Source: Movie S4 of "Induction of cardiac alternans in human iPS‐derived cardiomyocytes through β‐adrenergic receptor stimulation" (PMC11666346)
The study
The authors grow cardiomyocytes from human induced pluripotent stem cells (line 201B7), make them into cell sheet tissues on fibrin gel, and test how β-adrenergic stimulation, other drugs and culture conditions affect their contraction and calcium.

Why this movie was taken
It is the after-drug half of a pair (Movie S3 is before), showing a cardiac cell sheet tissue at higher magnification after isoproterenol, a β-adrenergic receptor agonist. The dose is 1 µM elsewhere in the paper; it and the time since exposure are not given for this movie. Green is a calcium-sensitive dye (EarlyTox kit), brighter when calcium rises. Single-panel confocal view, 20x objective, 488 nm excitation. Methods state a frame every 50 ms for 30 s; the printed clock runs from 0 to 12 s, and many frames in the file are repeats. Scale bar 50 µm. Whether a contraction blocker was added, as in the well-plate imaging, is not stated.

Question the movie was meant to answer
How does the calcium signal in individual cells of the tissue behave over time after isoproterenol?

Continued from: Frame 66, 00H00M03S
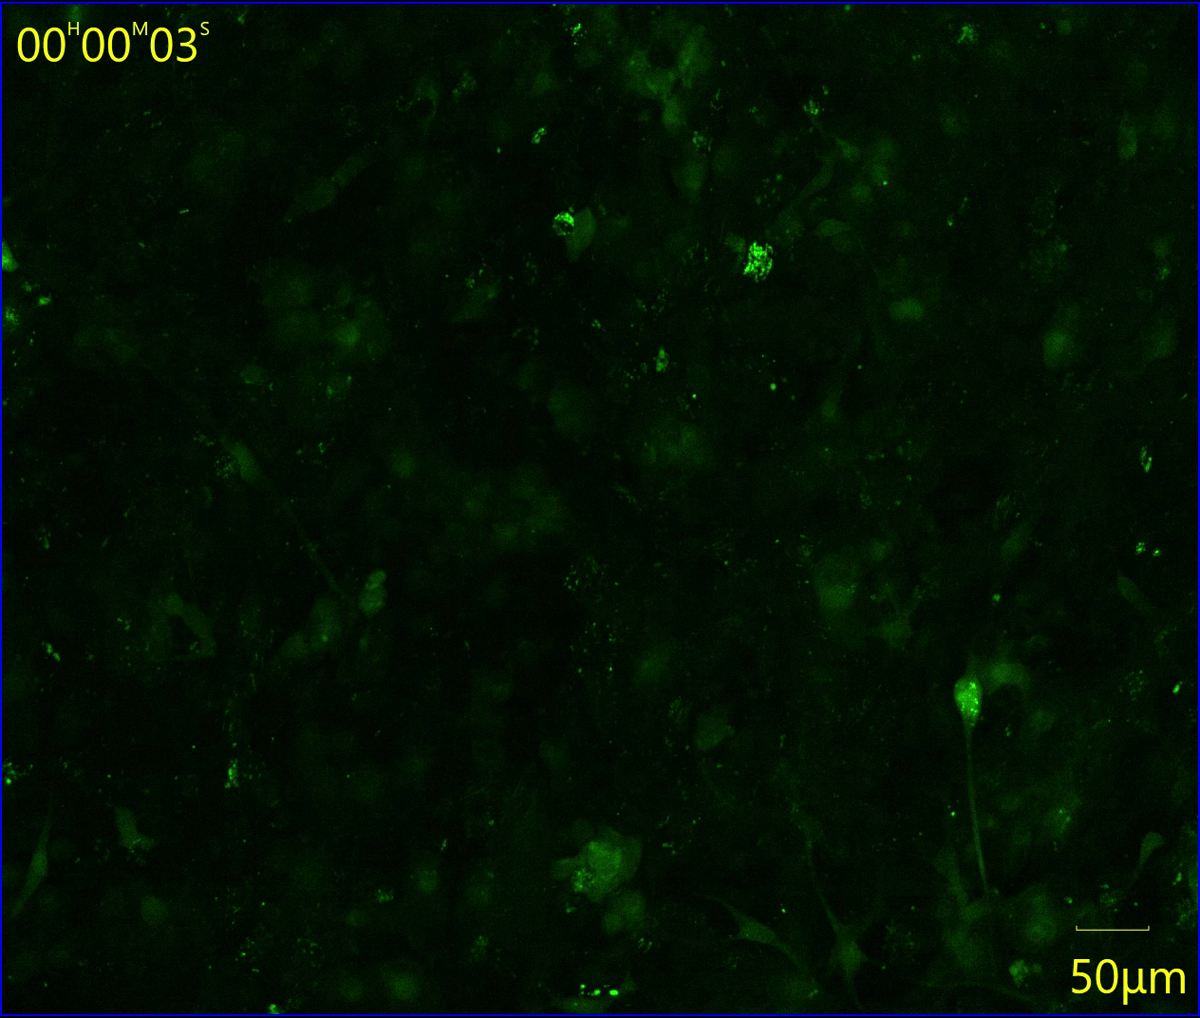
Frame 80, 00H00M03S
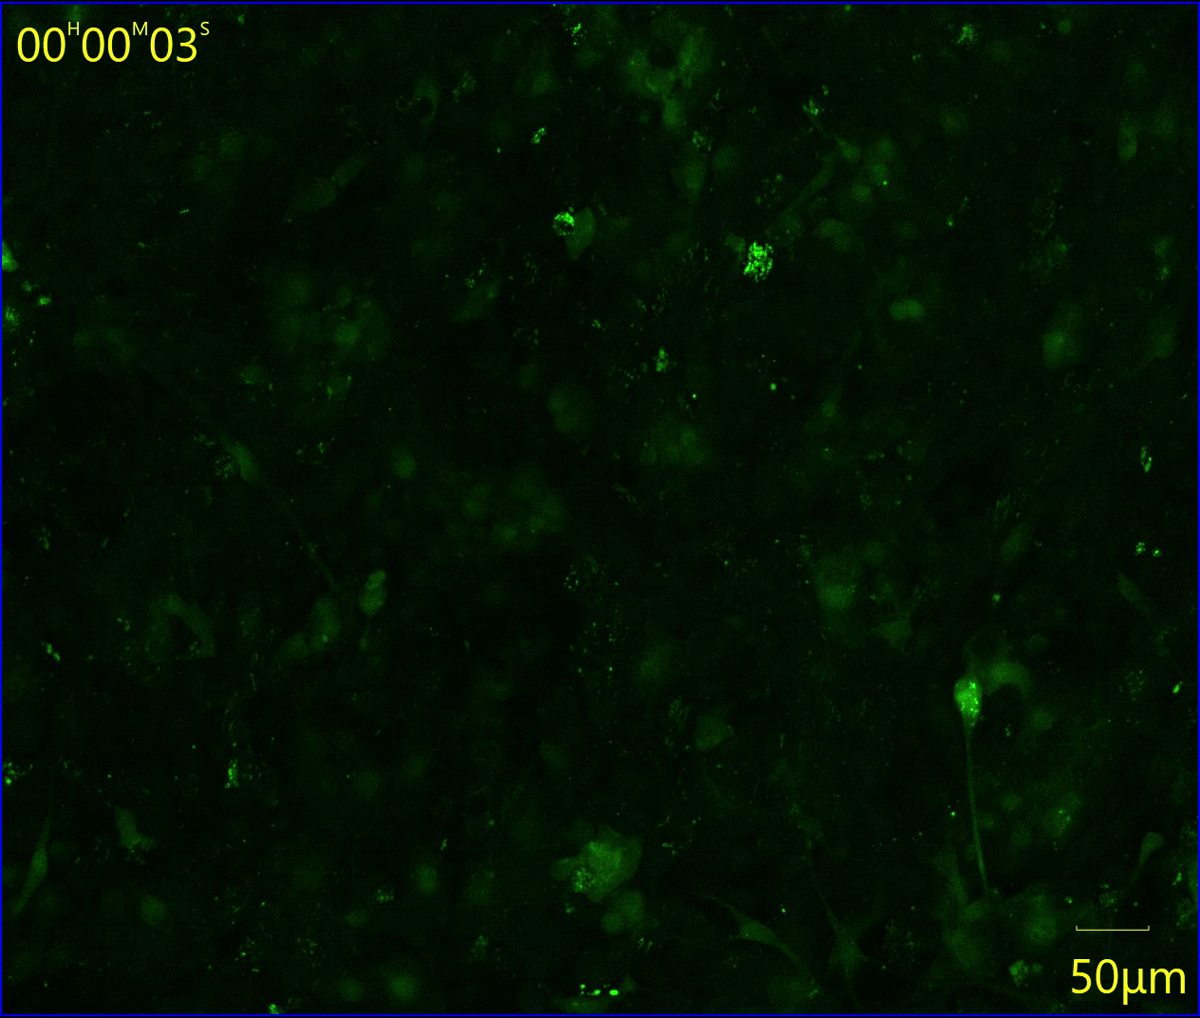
The cardiomyocytes fire a fourth beat and return fully to diastole while the clock still reads three seconds. Like the second, it is tall and brief: calcium rises about half as high again as in the first and third beats and falls without their plateau. The sheet therefore alternates between two forms of beat, with onset intervals of 0.99, 0.93 and 0.97 s. This looks like calcium alternans, perhaps because the sarcoplasmic reticulum or the action potential cannot recover fully at the faster rate. Granules near the bottom of the tissue again shift by about a micrometre, far more than in the third beat, so contraction seems to alternate too.

The angular myocyte repeats its sequence: the whole cell is lit, its cytoplasm clears, and two probable nuclei remain, fading into a dim pair. Many neighbouring myocytes pass through the same spotted stage, so slow nuclear clearance looks general.

The lower-left spindle cell stands out as the myocytes dim and then fades, consistent with a slower, beat-linked rise. The steadily bright group near the bottom barely stands out at high calcium while its lobed neighbour flashes, then looks as it did before; this favours high resting calcium or heavy dye loading over slow clearance. The granular clusters again do not cycle.

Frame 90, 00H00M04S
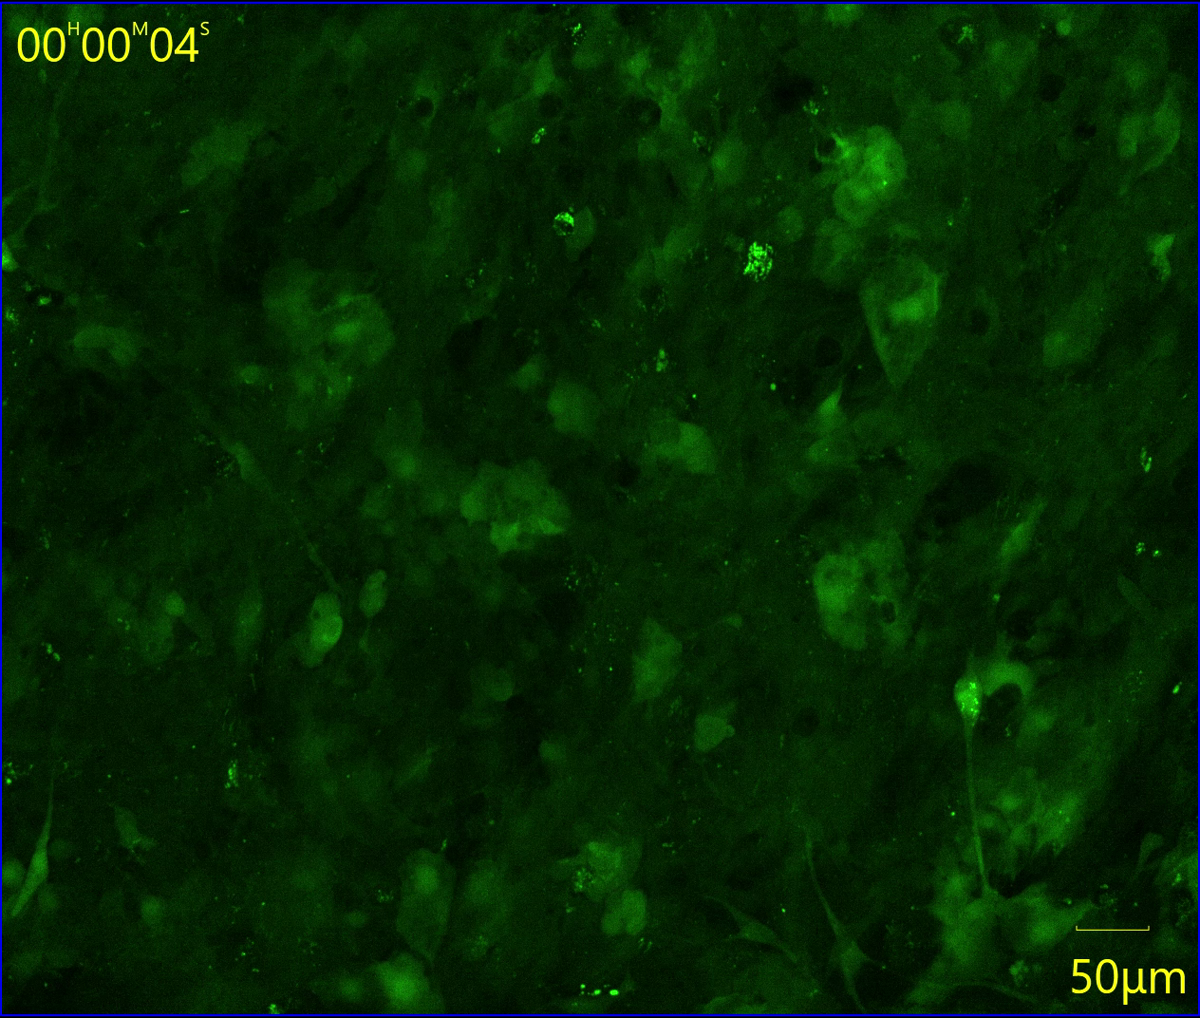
The cardiomyocytes start a fifth beat after a short diastole, and it is already past its peak. It returns to the low, long form of the first and third: cytosolic calcium peaks well below the fourth beat, then settles on a plateau, probably while L-type entry during a long action potential offsets SERCA and the exchanger. The alternation of low, long beats with tall, brief ones now holds over five beats. The latest interval is 0.93 s, and the longer intervals so far have preceded the tall beats.

Just before the flash, the tissue's upper and lower margins brighten slightly ahead of its middle. The same symmetrical pattern appears in an unrelated field filmed before the drug, so it almost certainly reflects the order in which the camera reads its rows rather than excitation entering from an edge. No side leads the other, and conduction is too fast to resolve.

The angular myocyte is lit throughout, its probable nuclei brighter than its dimming cytoplasm. The lower-left spindle cell brightens again, and the multipolar cell has begun a slow rise. The steadily bright cell group barely changes as its lobed neighbour responds, supporting high baseline signal, and the granular clusters remain constant.

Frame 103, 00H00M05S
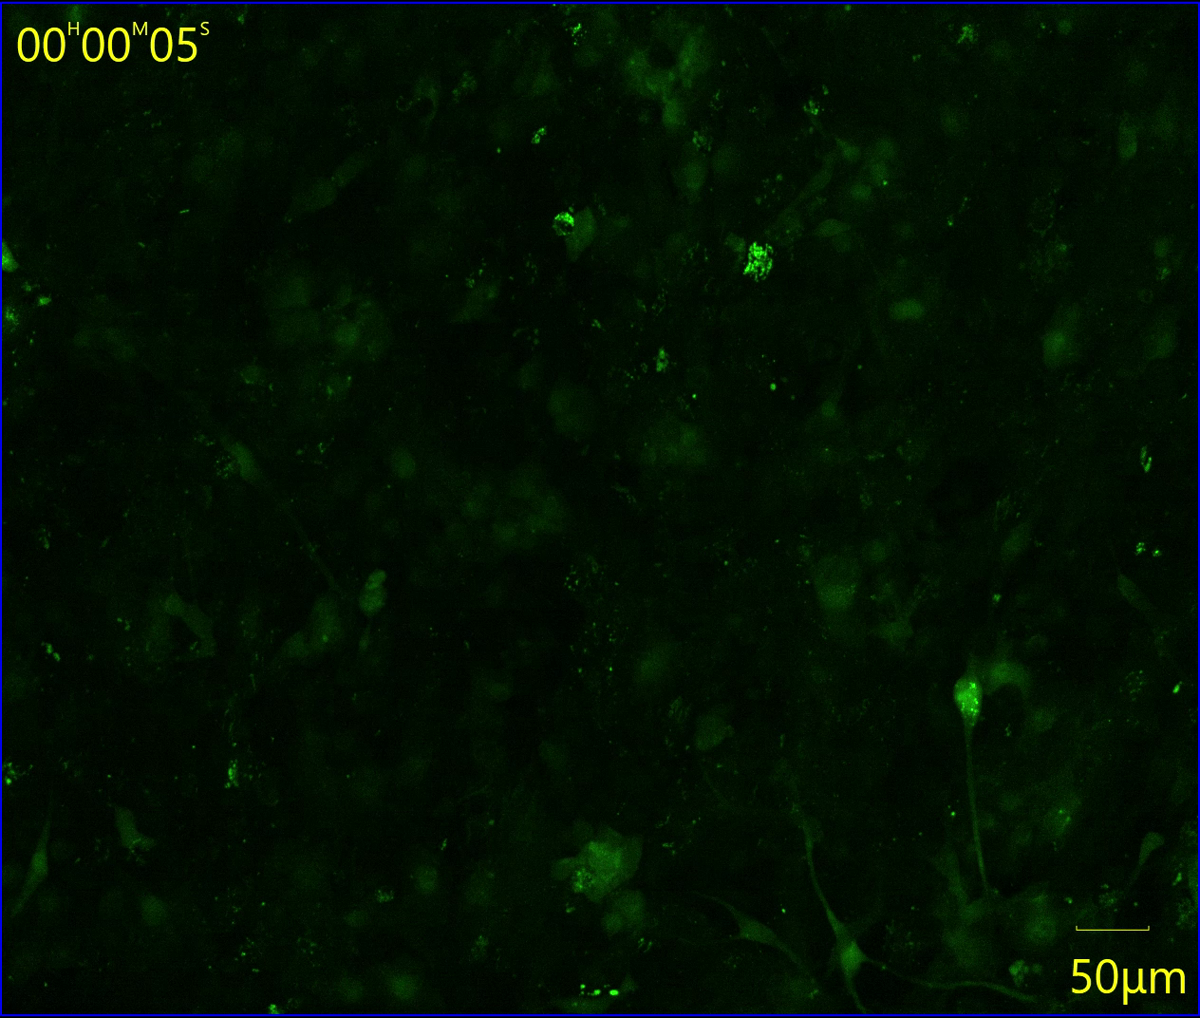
The cardiomyocytes clear the fifth calcium transient and return to diastole, with no sixth beat as the clock reaches five seconds. Cytosolic calcium holds at its intermediate level briefly, falls steeply across the whole sheet, then barely changes. That near-simultaneous fall suggests the coupled cells end their action potentials together, letting SERCA and the exchanger dominate. The angular myocyte again loses its cytoplasmic signal before its paired probable nuclei, which sink into a dim patch.

A small triangular cell near the centre and the lower-left spindle cell outlast their surroundings, then fade, consistent with slower clearance. The multipolar cell keeps brightening relative to its surroundings after the myocytes have cleared, reaching its maximum about 0.6 s after the beat began. A slow calcium rise explains this better than unmasking, since the myocyte glow has already gone. It may be weakly coupled, or it may respond to signals from the myocytes rather than to their voltage.

The steadily bright group near the bottom regains a broader outline simply because the surrounding glow falls away. The granular clusters keep their position and brightness, and tissue movement in this low beat was negligible, which argues against a return to focus.

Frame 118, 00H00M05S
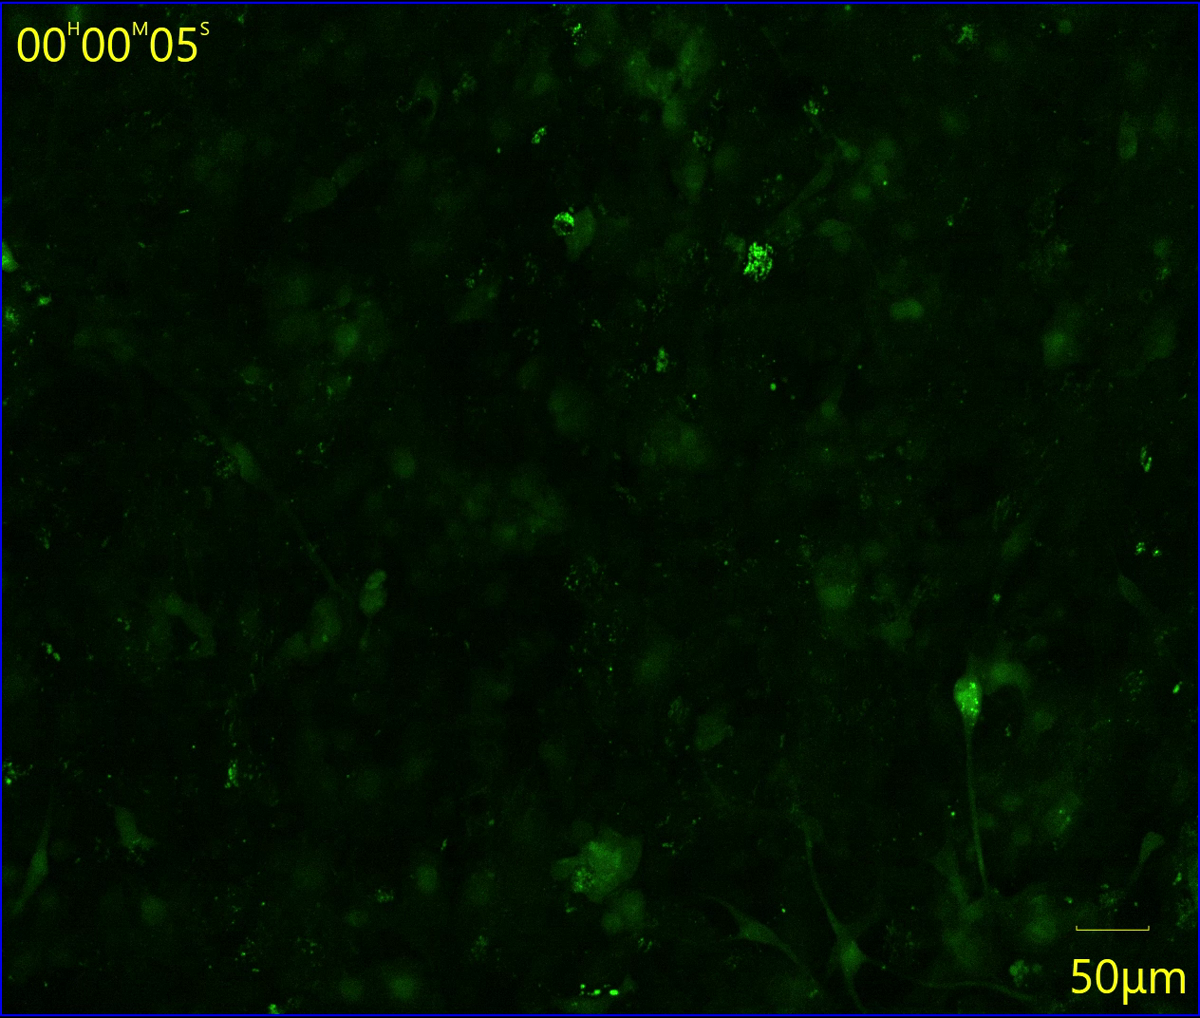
The cardiomyocytes fire a sixth beat and return to diastole while the clock still reads five seconds, after an interval of 0.97 s. It is again tall and brief, so all three even-numbered beats share one form and all three odd-numbered beats the other. Stable alternans at this rate is plausible if release or repolarisation recovers incompletely between beats. As before, granules near the bottom of the tissue move more in the tall beat, by about a micrometre.

The rise is caught partway, with the middle of the tissue still dim while the upper and lower parts are already bright. This is the camera's row order again rather than staged entry, because the right and left sides rise together.

Clearance then follows the familiar order: cytosolic calcium falls steeply, leaving many probable nuclei lit, including the angular myocyte's pair, which fade slowly. The central triangular cell and the lower-left spindle cell again outlast their neighbours, then dim.

The multipolar cell ends dimmer than at the same phase of the last beat, its lateral branch fainter. It seems to gain calcium late in a long beat and to lose it across a brief one, which would fit a slow response that needs sustained activity. The granular clusters stay constant.

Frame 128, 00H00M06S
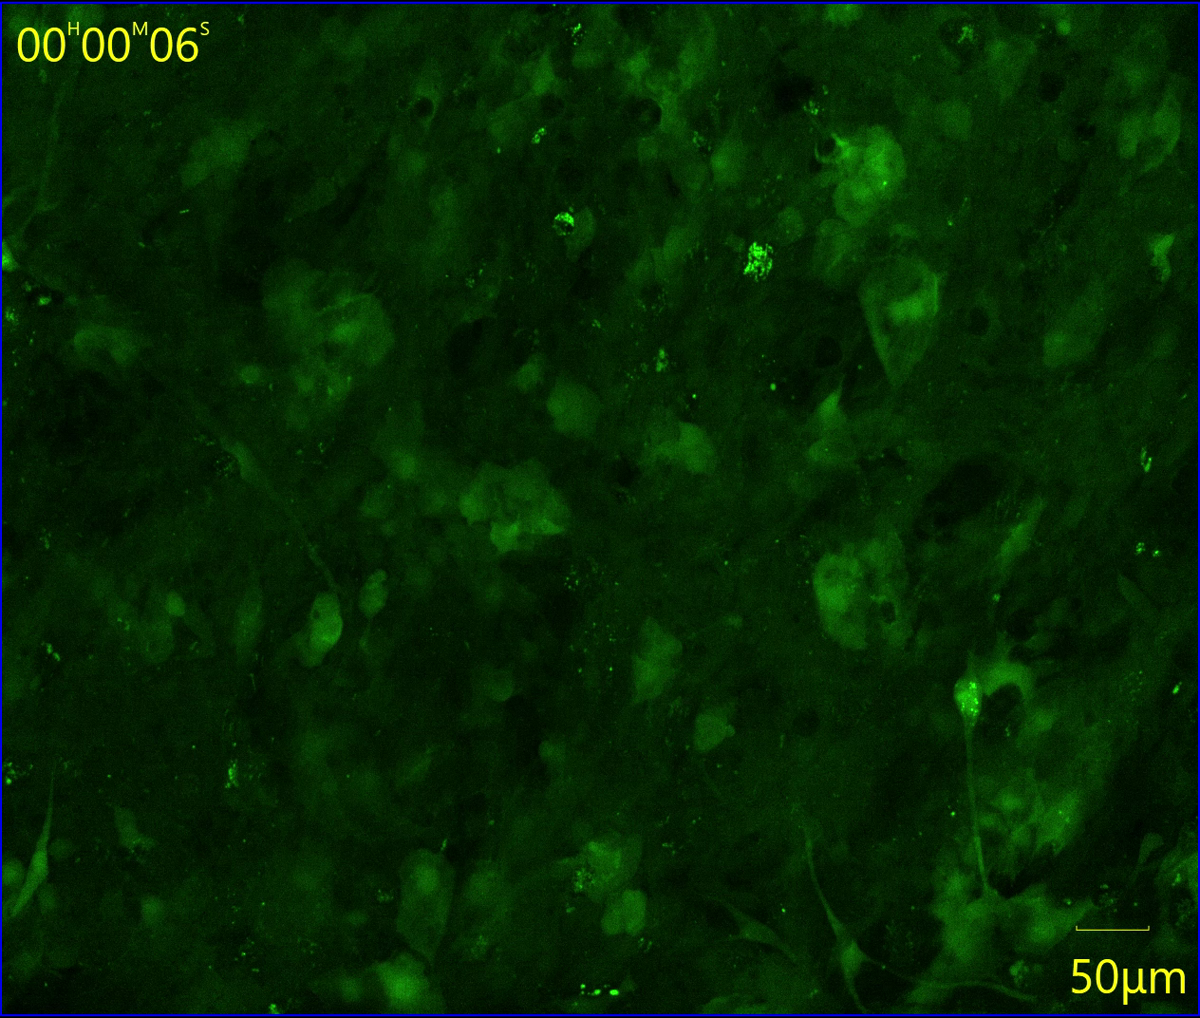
The cardiomyocytes fire a seventh beat and are already clearing it, 0.93 s after the sixth. It takes the low, long form expected of an odd-numbered beat, so the alternation continues while the mean rate stays steady. Diastolic calcium stays low, with the probable nuclei fading slightly. The whole sheet then jumps to high calcium, with rounded clusters left of centre lit as early as myocytes on the right, as expected of fast conduction through gap junctions.

Cytosolic calcium begins falling immediately to its plateau, faster in the flat surrounding sheet than in the angular myocyte, whose probable nuclei outshine its cytoplasm. Next to it, a dark round gap lies within a faintly lit oval outline, which favours a vacuole or other dye-free space inside an active cell over an unloaded cell.

The lower-left spindle cell brightens through the plateau, again showing a later, slower calcium rise than the myocytes. The multipolar cell starts to gain signal as well. The rounded cell with one process and the granular clusters do not cycle.

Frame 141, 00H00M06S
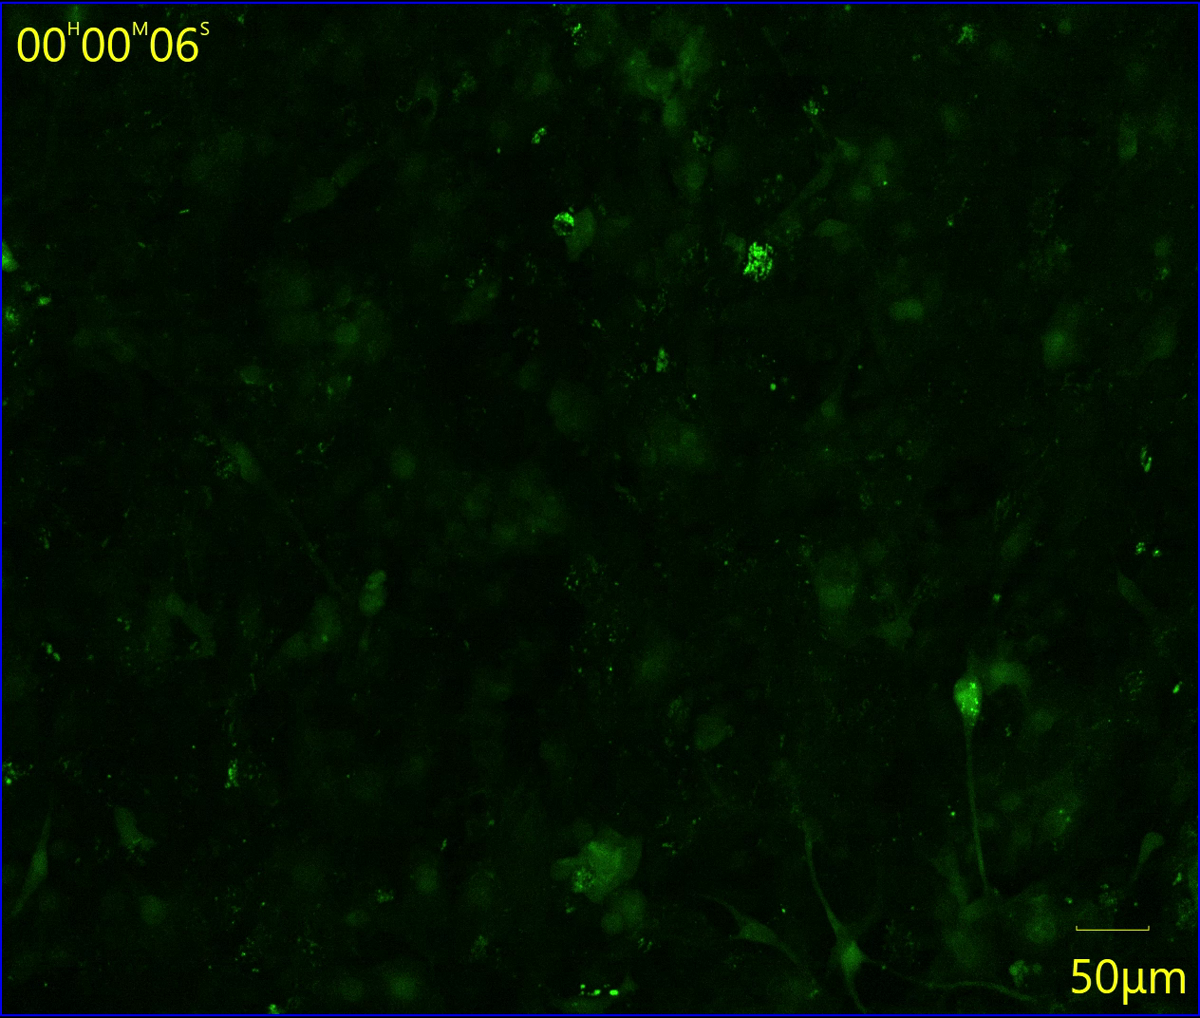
The cardiomyocytes finish clearing the seventh calcium transient and return to diastole before the clock leaves six seconds. The sheet holds its intermediate level briefly, loses most of its cytosolic signal in a steep, near-simultaneous fall, and then changes little, as expected once SERCA and the exchanger outpace calcium entry. In the angular myocyte the cytoplasm vanishes first, leaving its paired probable nuclei to fade slowly; the rounded cluster left of centre likewise breaks into spots. The central triangular cell again clears late.

As the myocytes darken, the steadily bright group near the bottom seems to gain a broader outline, and a slender cell emerges beside the upper myocytes. The group's own signal falls slightly rather than rising, and its texture stays sharp, so it is unmasked as the glow around it disappears. These cells probably displace myocytes from the imaged plane, which would make them merge with the lit sheet and stand out in diastole.

The multipolar cell, in contrast, rises until just after the steep fall and then starts to dim, repeating the slow response seen after the fifth beat. The granular clusters do not shift, so movement in this low beat is too small to explain these changes.

